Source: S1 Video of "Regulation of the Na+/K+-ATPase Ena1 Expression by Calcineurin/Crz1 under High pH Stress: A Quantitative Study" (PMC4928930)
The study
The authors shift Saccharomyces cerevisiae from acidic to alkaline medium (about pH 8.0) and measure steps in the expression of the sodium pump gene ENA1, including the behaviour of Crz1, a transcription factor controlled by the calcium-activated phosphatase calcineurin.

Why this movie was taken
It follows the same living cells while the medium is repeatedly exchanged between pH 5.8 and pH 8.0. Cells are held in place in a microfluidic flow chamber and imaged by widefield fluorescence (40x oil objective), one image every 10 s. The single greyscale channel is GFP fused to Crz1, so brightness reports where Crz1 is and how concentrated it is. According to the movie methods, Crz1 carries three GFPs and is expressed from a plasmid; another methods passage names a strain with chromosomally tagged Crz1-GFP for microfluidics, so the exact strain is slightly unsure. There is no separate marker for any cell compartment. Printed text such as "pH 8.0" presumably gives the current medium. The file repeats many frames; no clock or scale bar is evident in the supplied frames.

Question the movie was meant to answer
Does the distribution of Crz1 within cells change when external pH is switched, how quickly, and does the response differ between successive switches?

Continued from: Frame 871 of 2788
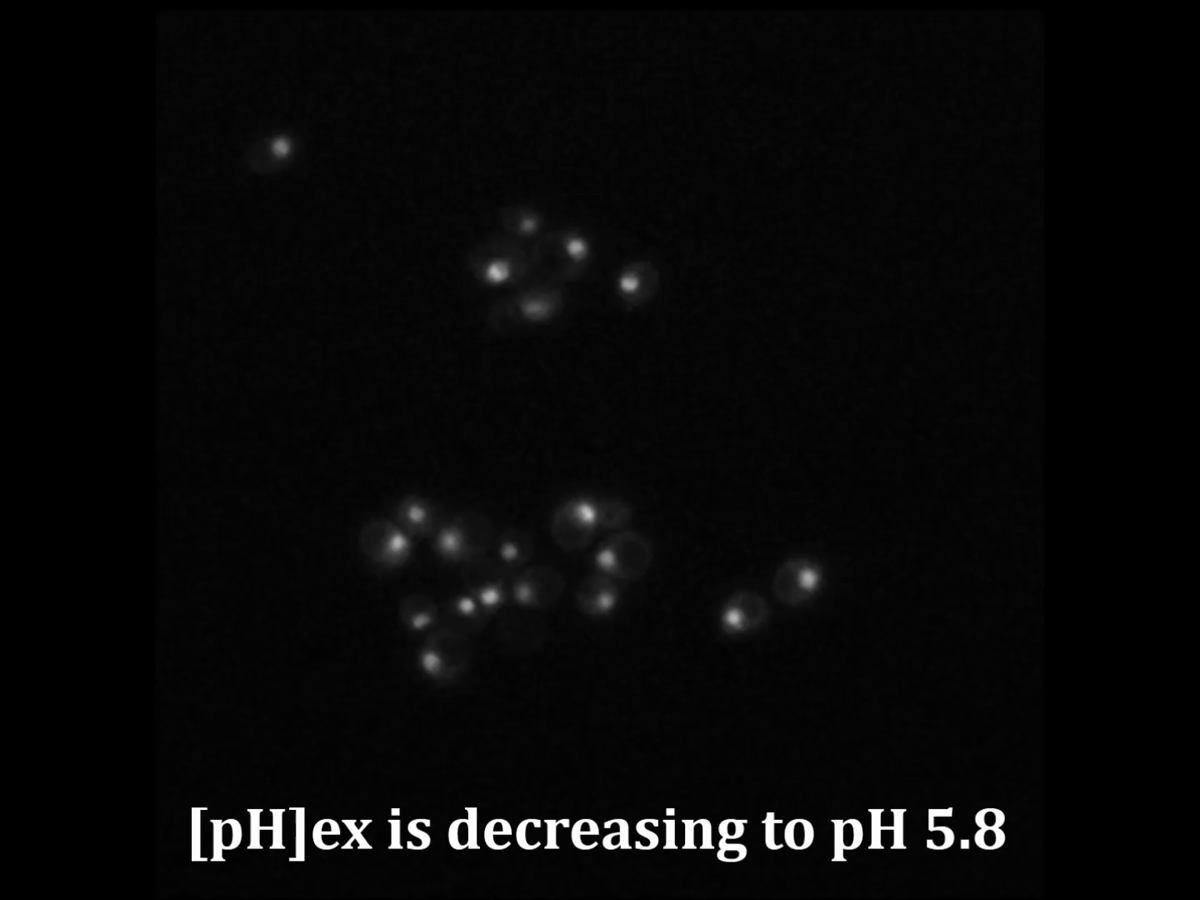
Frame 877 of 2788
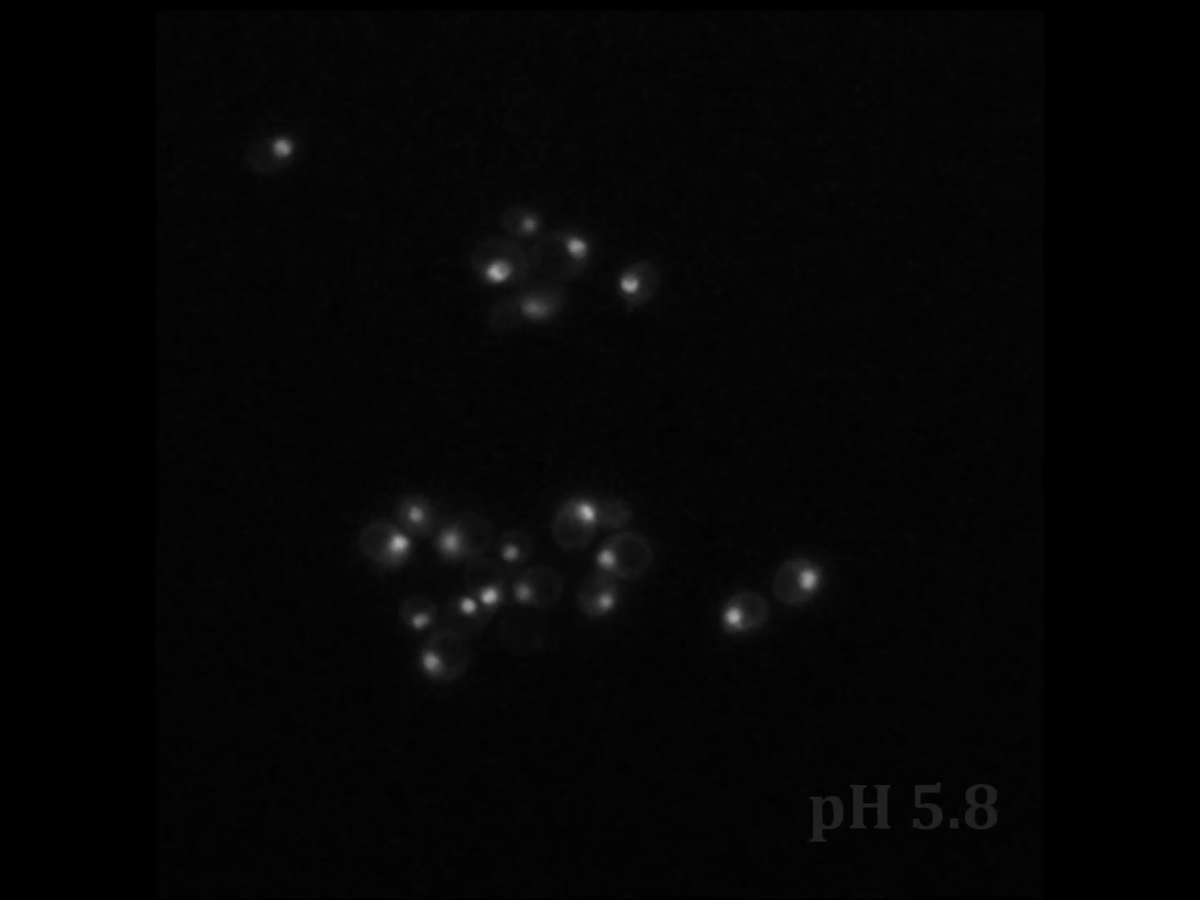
The yeast continue to return Crz1 slowly to the cytoplasm, probably because the kinases and Msn5 are gaining slightly on calcineurin. Cytoplasmic Crz1-GFP rises a little in several cells, making the rims around vacuoles easier to see in both clusters. Several foci dim slightly, including that of the small cell at the upper left of the lower cluster. The change is a small single step, so focus could contribute, but it continues the earlier direction.

Nearly every nucleus still holds a clear focus as the pH 5.8 label fades in. The label therefore marks the medium, while Crz1 localisation still largely reflects the preceding alkaline period.

Two close foci in the lower cluster now have faint cytoplasm extending to opposite sides, so they probably belong to separate cells rather than to one dividing nucleus. A dim cell beneath them shows diffuse signal without a focus; its Crz1 level may be low or its nucleus out of focus.

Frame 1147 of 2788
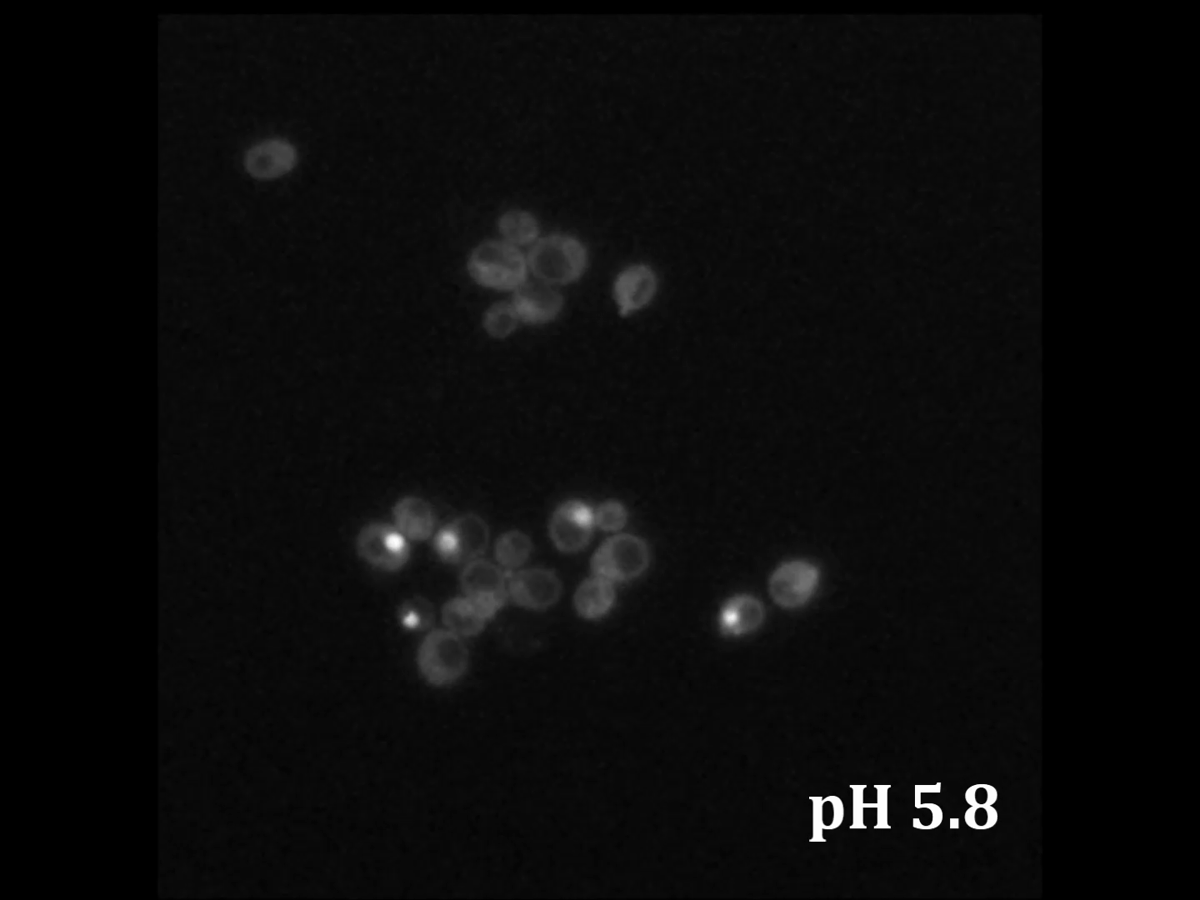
Most of these yeast complete Crz1 export, so calcineurin has probably fallen below the opposing kinases and Msn5 in them. Foci fade progressively while cytoplasmic Crz1-GFP refills around the vacuoles. Every upper-cluster cell loses its focus, with most of the change done well before the end. This reciprocal shift confirms that the alkaline-driven accumulation was reversible nuclear localisation rather than aggregation.

About five cells keep a bright focus, four of them in the lower cluster, although their own cytoplasm partly refills. The early-patch cell is the fifth: its neighbour clears in the same flow, so trapped alkaline medium is unlikely. Since the early-patch cell also held its patch before alkalinity, persistent calcineurin signalling, damage or an aggregate remain possible. The other four had no clear focus at baseline, so lingering calcium or slow rephosphorylation could be holding Crz1 there.

The suspected bud refills while its partner's focus persists. The two close foci dissolve into separate cells, as proposed.

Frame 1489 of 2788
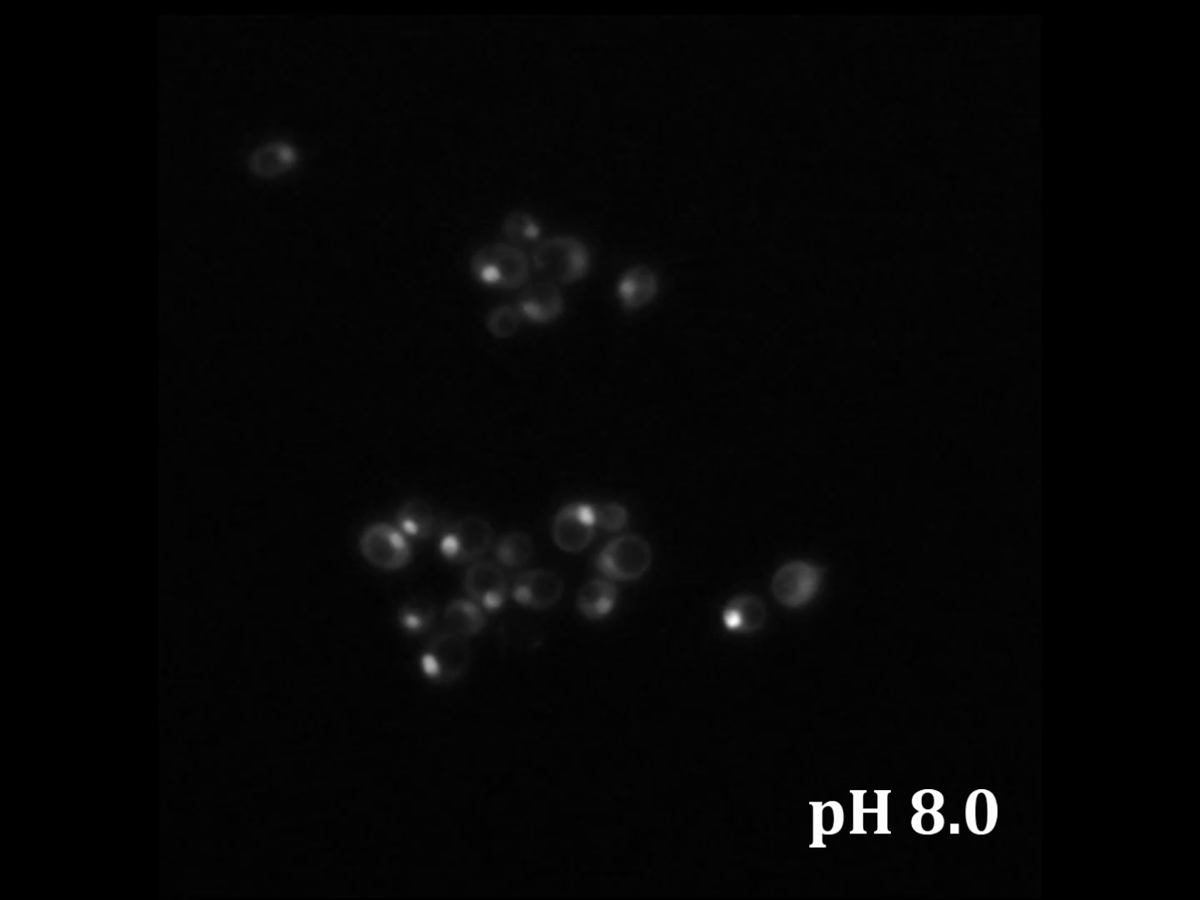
The yeast import Crz1 again under a second alkaline exposure, so the calcineurin switch can be re-used. First, export finishes at pH 5.8: three of the four lingering lower-cluster foci dim, one fading into its refilled cytoplasm, which favours slow export over permanent retention. The lowest lower-cluster cell then starts to form a focus just before the rise is announced, so it either burst spontaneously or met new medium before the label. Other foci follow and build at pH 8.0 until most cells have a probable nuclear focus while their cytoplasm dims.

This second response comes sooner after its label. By the end, about 18 images after the announcement, some 19 of 22 cells have a clear focus; at the same delay in the first exposure about three did. Four nuclei were already loaded when the label appeared, too few to explain the gap. Residual calcium signalling or partly dephosphorylated Crz1 could prime the cells, though earlier arrival of medium or a different focal plane could also contribute.

The early-patch cell's neighbour again lags, suggesting a lasting cell-specific difference. The leftmost lower-cluster cell, among the last to release Crz1, regains only a weak focus. A small lower-cluster cell dims without a clear focus as its partner's nucleus brightens, as a bud connected to its mother might. Display scaling may add to the dimming.

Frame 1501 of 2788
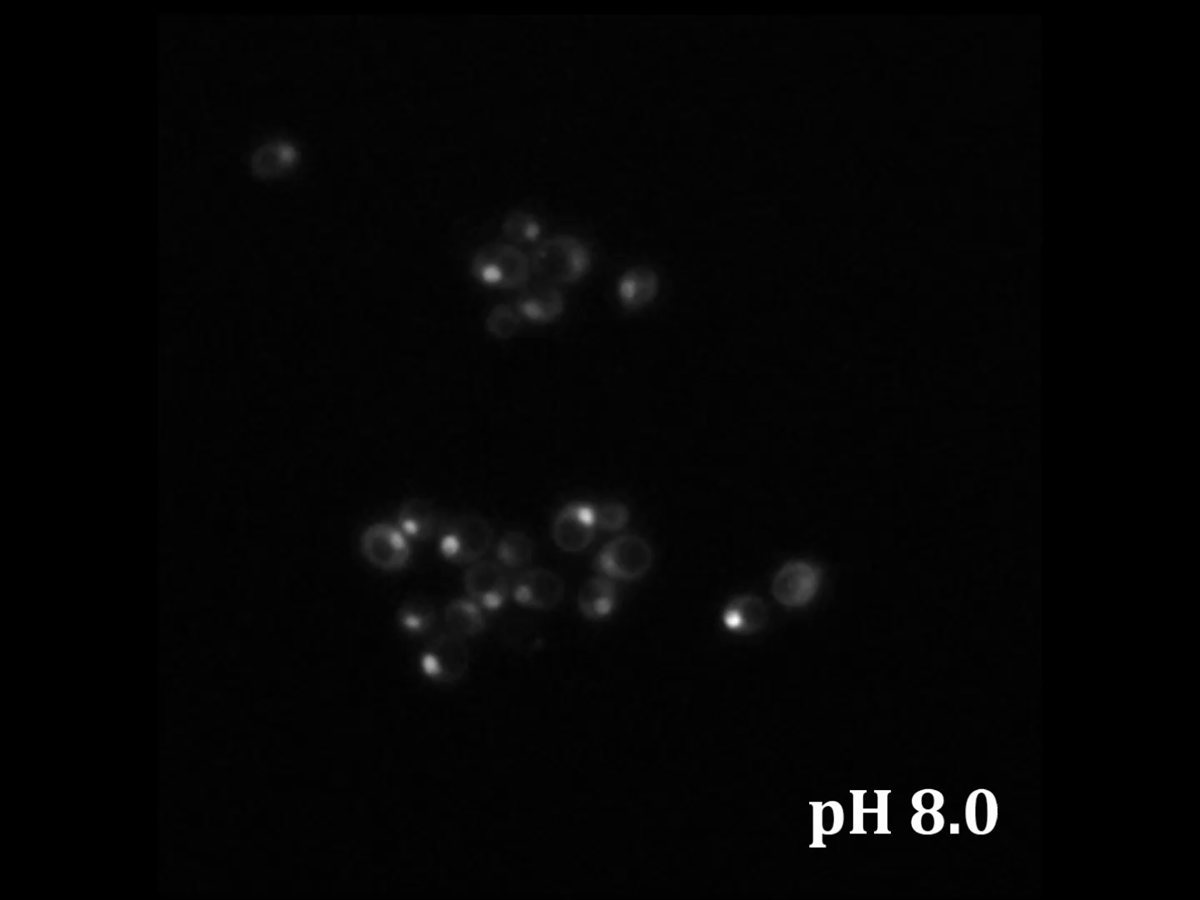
The yeast hold Crz1 in their nuclei under the second alkaline exposure, with import probably still slightly ahead of export. Nearly every focus keeps its position and most of its brightness, while the cytoplasm around vacuoles dims a little in several cells of both clusters. In the cell near the lower right of the lower cluster, the focus stands out slightly better as its surroundings fade, which fits continued dephosphorylation and import. The dimming is small and partly shared, however, so bleaching or a slight focus change could explain much of it.

The early-patch cell's neighbour still carries bright, diffuse Crz1 without a compact focus. A fainter round interior now shows within it, more likely its vacuole coming into focus than a nucleus filling. This cell remains behind although it sits in the same medium as a strongly nuclear neighbour, so a difference in its own calcium signalling or transport is plausible, but its nucleus could also lie out of focus.

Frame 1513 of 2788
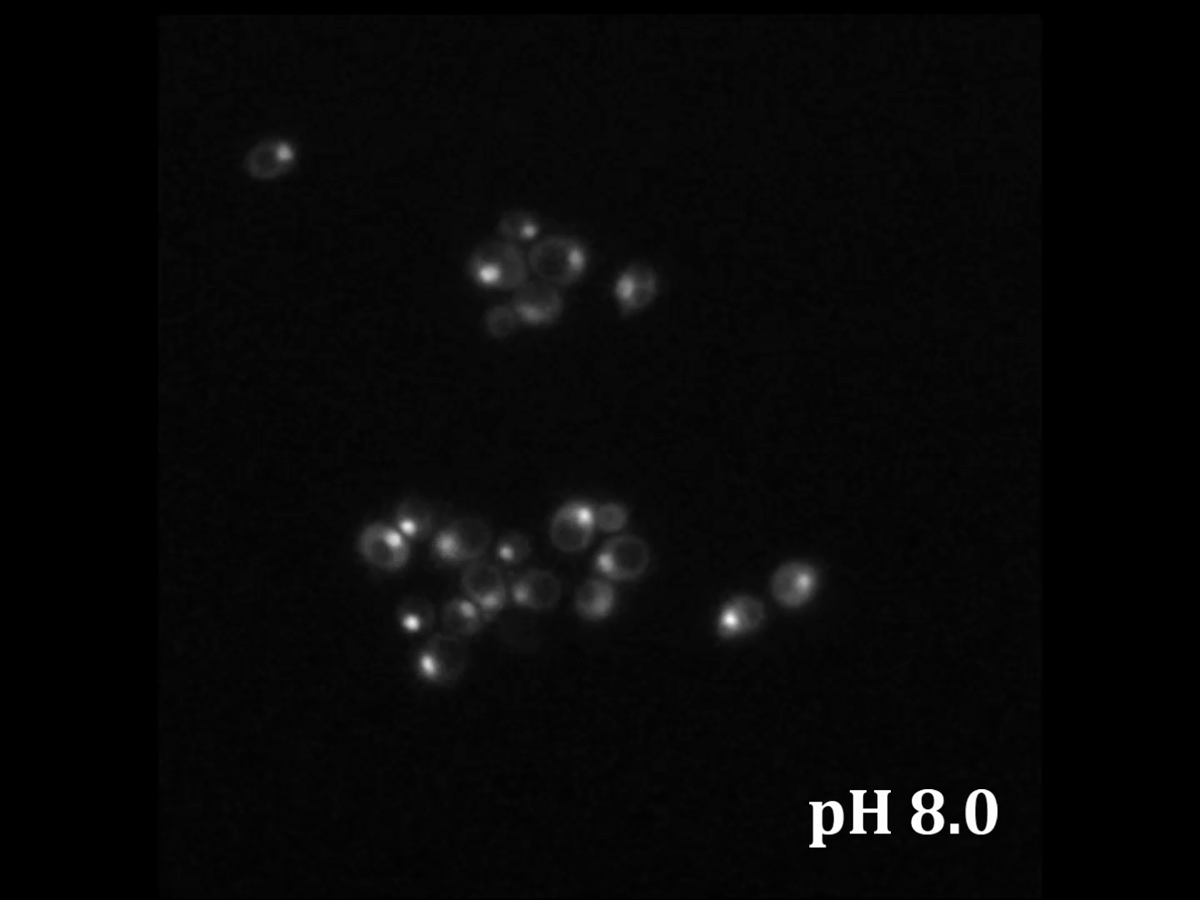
The yeast still hold Crz1 in their nuclei, and this interval mostly shows that more of them had already done so than it seemed. In one step, compact foci appear or sharpen in several cells, including a small central cell of the lower cluster, the vacuole-rich cell at its right edge and the large right-hand cell of the upper cluster. At the same moment, nuclei elsewhere blur, including the one near the lower right of the lower cluster. Such opposite changes, with a slight shared shift and nothing further afterwards, suggest a new focal plane rather than simultaneous import and export. The brighter cytoplasm is therefore weak evidence for Crz1 leaving nuclei, and display scaling may contribute.

The early-patch cell's neighbour now shows a focus, and the leftmost lower-cluster cell shows a strong one. This weakens the earlier readings of a lasting signalling lag and weak re-entry; hidden nuclei probably explain much of both. The small cell touching the bright nucleus at the top of the lower cluster still lacks a focus, so it could be a bud without its own nucleus.

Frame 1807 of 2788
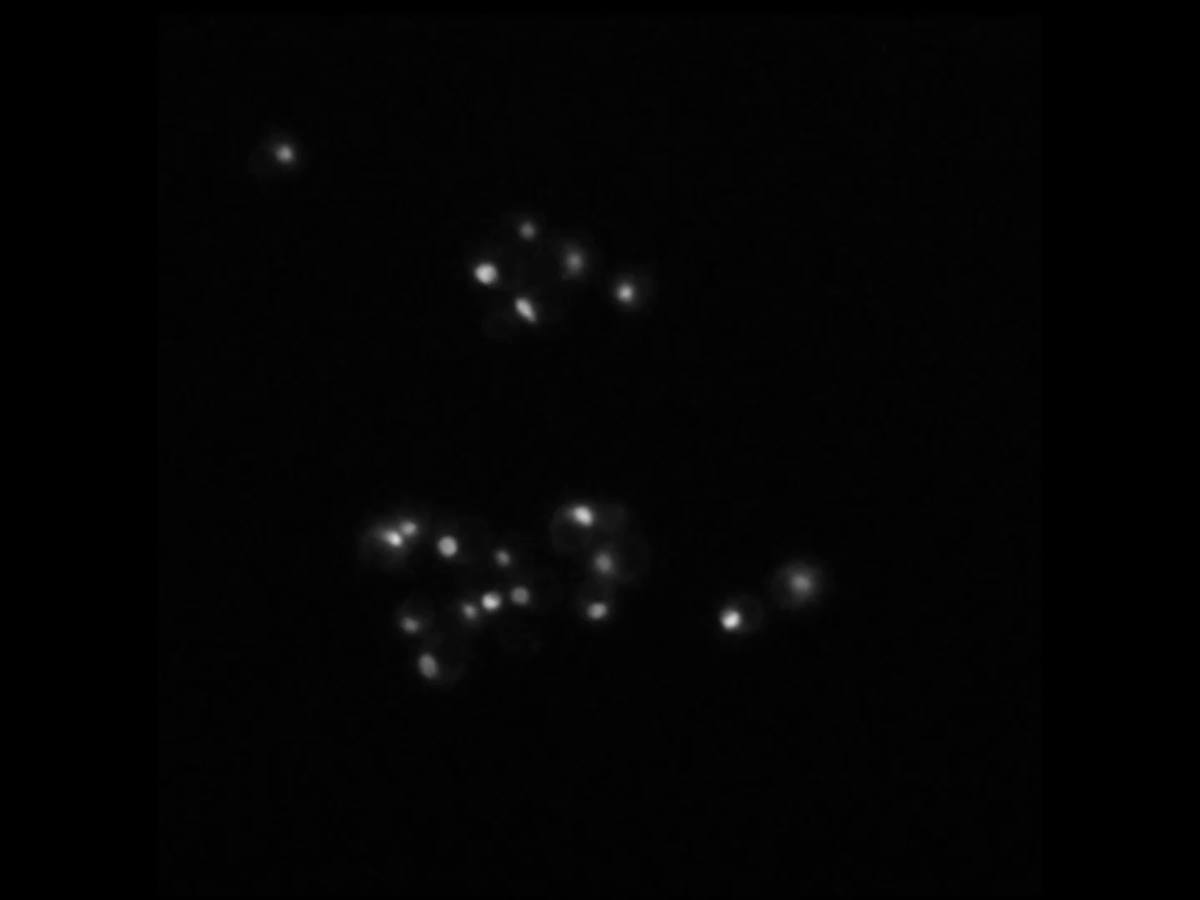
The second alkaline exposure drives nearly all visible Crz1 into the nuclei, so these yeast respond about as completely as they did the first time, with no clear loss of sensitivity. The altered focal plane I saw last lasts only one image: the earlier view then returns, and some foci it had revealed blur again without having lost their Crz1. From there the contrast between focus and cytoplasm within single cells climbs steadily, as central lower-cluster cells gain compact foci, and approaches a plateau in the last third of the interval. Calcineurin probably keeps ahead of the kinases and Msn5. Display scaling may exaggerate the darkening, but this contrast within cells supports import. Individual foci still sharpen or soften later, probably through small focus shifts.

The early-patch cell's neighbour drains more slowly and ends with a hazy focus. This partly restores the cell-specific lag I had attributed to a hidden nucleus, although blur still contributes.

The small cell touching the bright nucleus at the top of the lower cluster again dims without gaining a focus, strengthening the bud interpretation. The pH label has gone, but no cytoplasm refills yet.

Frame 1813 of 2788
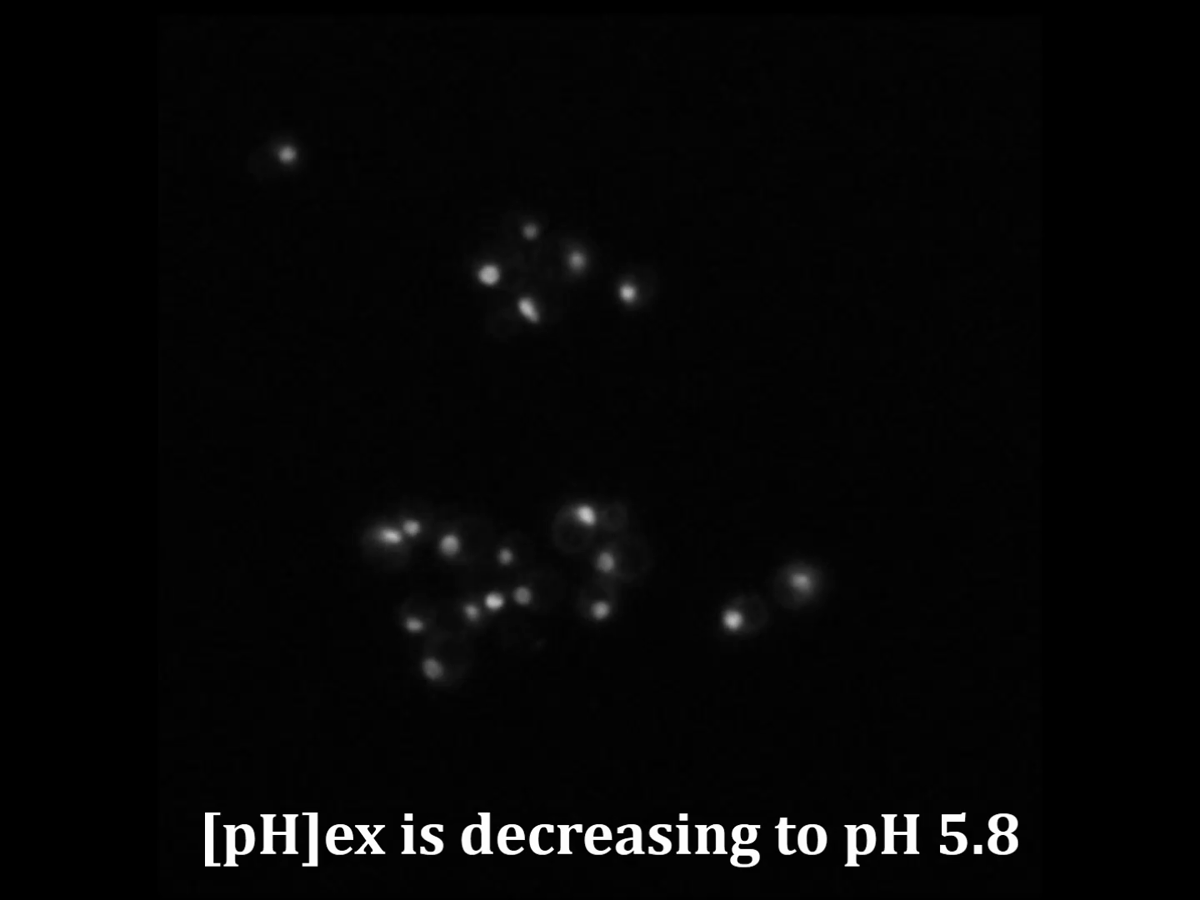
The yeast still keep Crz1 in their nuclei as the label announces the second return to pH 5.8, so export has not clearly overtaken import. Every focus persists. Faint cytoplasmic rims become slightly easier to see in a few cells, including the early-patch cell and the vacuole-rich cell at the top of the lower cluster. This could be the first Crz1 leaving nuclei, but it comes in one step with a small shared shift of the cells, and some foci soften while others sharpen. A focus change during medium exchange therefore explains it at least as well. The first return to acid also began with nuclei still full, as expected if calcineurin must quieten and Crz1 be rephosphorylated before Msn5 exports it.

The focus in the early-patch cell's neighbour looks somewhat more compact, so blur probably contributed to its earlier haziness. The suspected bud now shows a faint rim around a dark interior, probably a vacuole, but still no nuclear focus; its connection to the adjacent cell remains unproven.

